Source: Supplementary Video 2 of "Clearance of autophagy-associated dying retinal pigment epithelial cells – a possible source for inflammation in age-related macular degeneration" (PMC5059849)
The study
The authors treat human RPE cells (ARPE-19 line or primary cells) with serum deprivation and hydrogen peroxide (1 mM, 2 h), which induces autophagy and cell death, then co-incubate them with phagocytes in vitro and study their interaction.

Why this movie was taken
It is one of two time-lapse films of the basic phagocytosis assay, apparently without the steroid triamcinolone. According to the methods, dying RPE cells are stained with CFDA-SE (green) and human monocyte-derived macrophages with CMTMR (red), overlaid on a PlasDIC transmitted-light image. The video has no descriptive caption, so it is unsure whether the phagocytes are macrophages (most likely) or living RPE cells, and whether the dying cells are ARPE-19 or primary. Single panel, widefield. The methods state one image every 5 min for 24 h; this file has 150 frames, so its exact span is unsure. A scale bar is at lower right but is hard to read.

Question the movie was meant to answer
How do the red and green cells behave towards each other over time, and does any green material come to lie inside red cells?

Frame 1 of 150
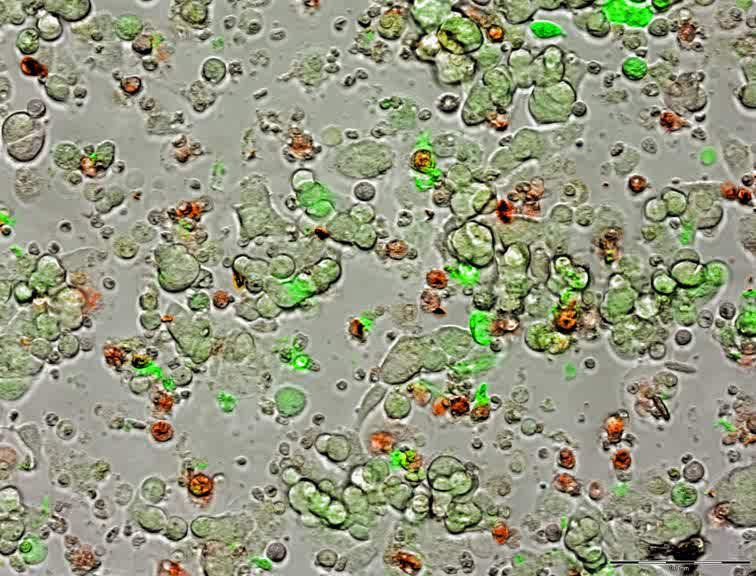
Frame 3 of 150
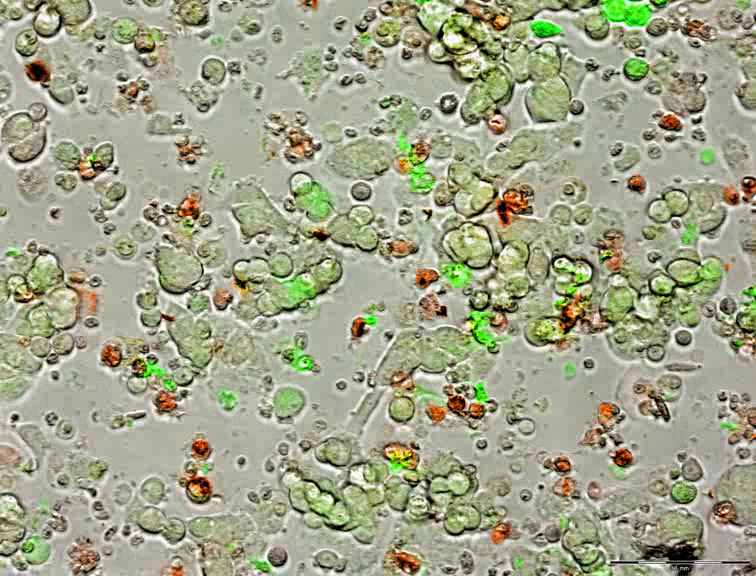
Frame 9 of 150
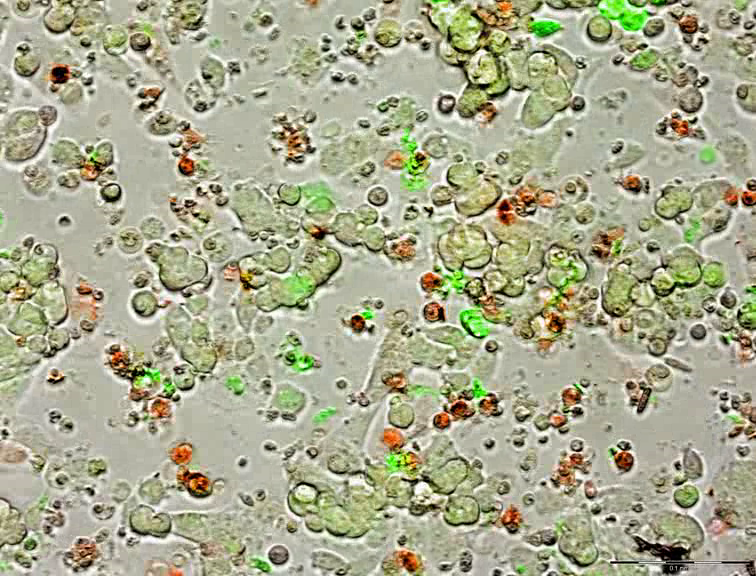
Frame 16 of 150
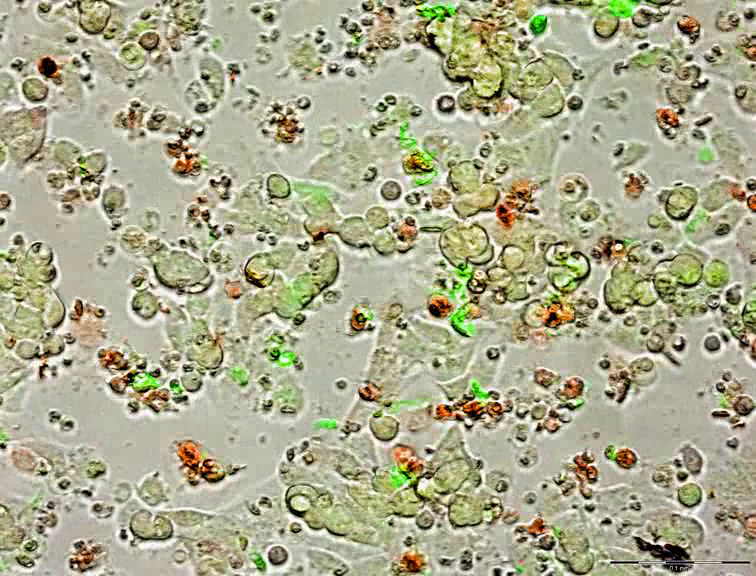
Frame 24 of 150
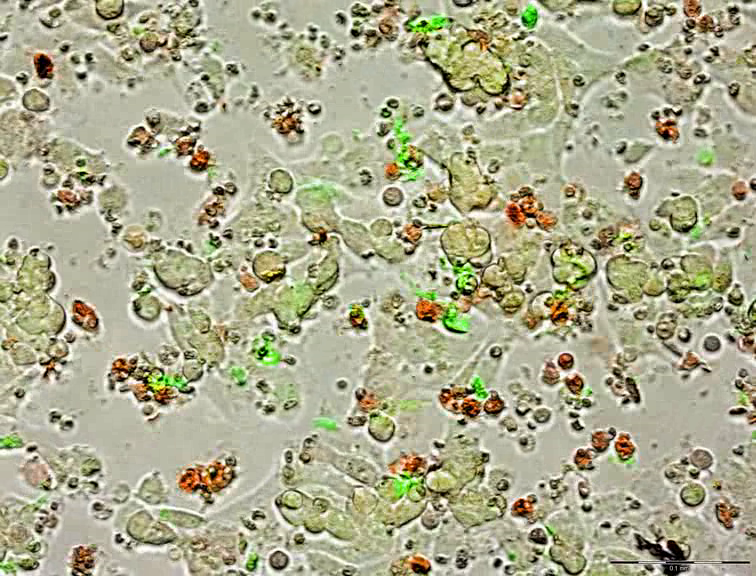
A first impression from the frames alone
Cells treated as 'dying' rebuild a nearly continuous flat layer while clearance is being filmed. Seen: swollen, lobed, weakly CFDA-SE-labelled clusters sink. Thin cells with sharp borders advance from them, and open floor is almost gone by the end. Newly covered ground gains weak CFDA-SE signal. Known: the notes cite about half viability after the same treatment in stem-cell-derived RPE. Inference: many target cells recover from blebbing and rounding. Loss of rounded cells then overstates clearance, and the survivors may themselves compete as phagocytes.

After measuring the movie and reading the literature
"Dying" eye cells flatten and re-cover the dish
In a film meant to show immune cells clearing dying retinal pigment cells, rounded clusters of the supposedly dying cells flatten and spread until almost no bare dish is left, most simply because a third to a half of the treated cells were still alive when added.

What is missing comes first: no film carries an RPE marker, viability dye or caspase reporter, and none lacks macrophages. So the flattening below is seen; its cause is inferred.

The film was made to show macrophages clearing oxidant-treated retinal pigment epithelial cells. The first reader noticed targets doing the opposite of dying. That is right for the cells I could follow: one lobe and two clusters. At the start the upper-right gap is bare and flanked by lobed, weakly green clusters. From about frame 8 a bright-edged lamella moves out, and a lobe tilts, thins and is flat by frame 24-28. The lower cluster flattens by frame 50. Texture-free floor drops from about 9% to 0.5% and bare blocks from 112 at frame 30 to 1 at 140, mostly after frame 40; debris and red cells take part of it. Drift, repeated frames and focus do not explain it.

The dye claim is weak. One front carries green, and two of three measured clusters lose green as they thin, the third does not. Over 68 newly covered blocks there is no gain, and the picture drifts to yellow-red. Origin rests on shape in a few examples.

The likely cause is ordinary. Targets were treated as a monolayer, harvested and added, and 28.6% of ARPE-19 or 51.6% of primary cells were still negative for both death markers. Viable detached epithelial cells re-attach and spread. Lobes at frame 1 fit trypsinised clumps as well as death blebs. Reversal of early death signals is documented in neuron-like cells and reviewed for others, but nothing here tests it.

Recurrence is limited to 1 of 5 films: Video 5 repeats it; Video 1 clumps compact; Videos 3, 4 and 7 form no such sheet.

The reader's suggestion that clearance is overstated does not apply to the plotted data, which score double-labelled phagocytes by flow cytometry. It matters for anyone judging the video by eye. Whether the survivors compete as phagocytes is untested.

The nearest known paper is the source itself: in the passages read it reports the viable remainder but not the regrowth. A follow-up is to film sorted annexin or caspase reporter cells with and without macrophages. I rate this a real, apparently unreported but unsurprising feature of the assay.

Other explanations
(1) Recovery after real death signals (reversed PS exposure, anastasis) as a substantial contributor. For: lobed look; 41% of ARPE-19 AnxV+ only; reversal known in other cells. Against: no marker here, and trypsinised clumps can look the same. About 10%.
(2) Most of the sheet is spreading macrophages or unlabelled phagocytes. For: spindle, macrophage-like cells in Videos 1 and 7; no general green gain. Against: red cells stay small here and the followed flat cells come from lobed green clusters. About 8%.
(3) Living RPE plated as phagocytes. Against: these should be CMTMR-labelled and flat from frame 1, while the gap is bare. About 5%.
(4) Focus or display change revealing an existing layer. Against: moving borders, steady sharpness. About 2%.

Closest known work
Nearest opened: the source, PMC5059849 - same cells and treatment, reports the viable fraction, not spreading. What is left as new is only the filmed flattening of treated target clusters into a near-continuous layer. PMC6412543 (opened, passages): same group, hESC-RPE, same treatment; swelling, detachment and reduced viability; no re-spreading in the passages read. PMC10329692 (opened, passages): ethanol-stressed SH-SY5Y recover from blebbing and PS exposure on film; other cell and stressor, with the markers missing here. PMC5655817 (opened, passages): anastasis review in many cell types; RPE not named in the passages read. PMC5562711 (abstract only): non-apoptotic RPE blebbing in diabetes.

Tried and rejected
General green gain on newly covered floor: null over 68 blocks; kept only as a local result at one front. Bare-floor comparison across films as a test of spreading: rejected because macrophage crowding and debris dominate in Videos 5 and 7 (6.1 to 3.5% and 9.1 to 5.2%). Several hand-placed 'bare' patches held texture and were not used. Late colour: rejected for the global yellow-red shift. Four searches found no direct precedent for RPE anastasis or re-spreading; this is a limited search.

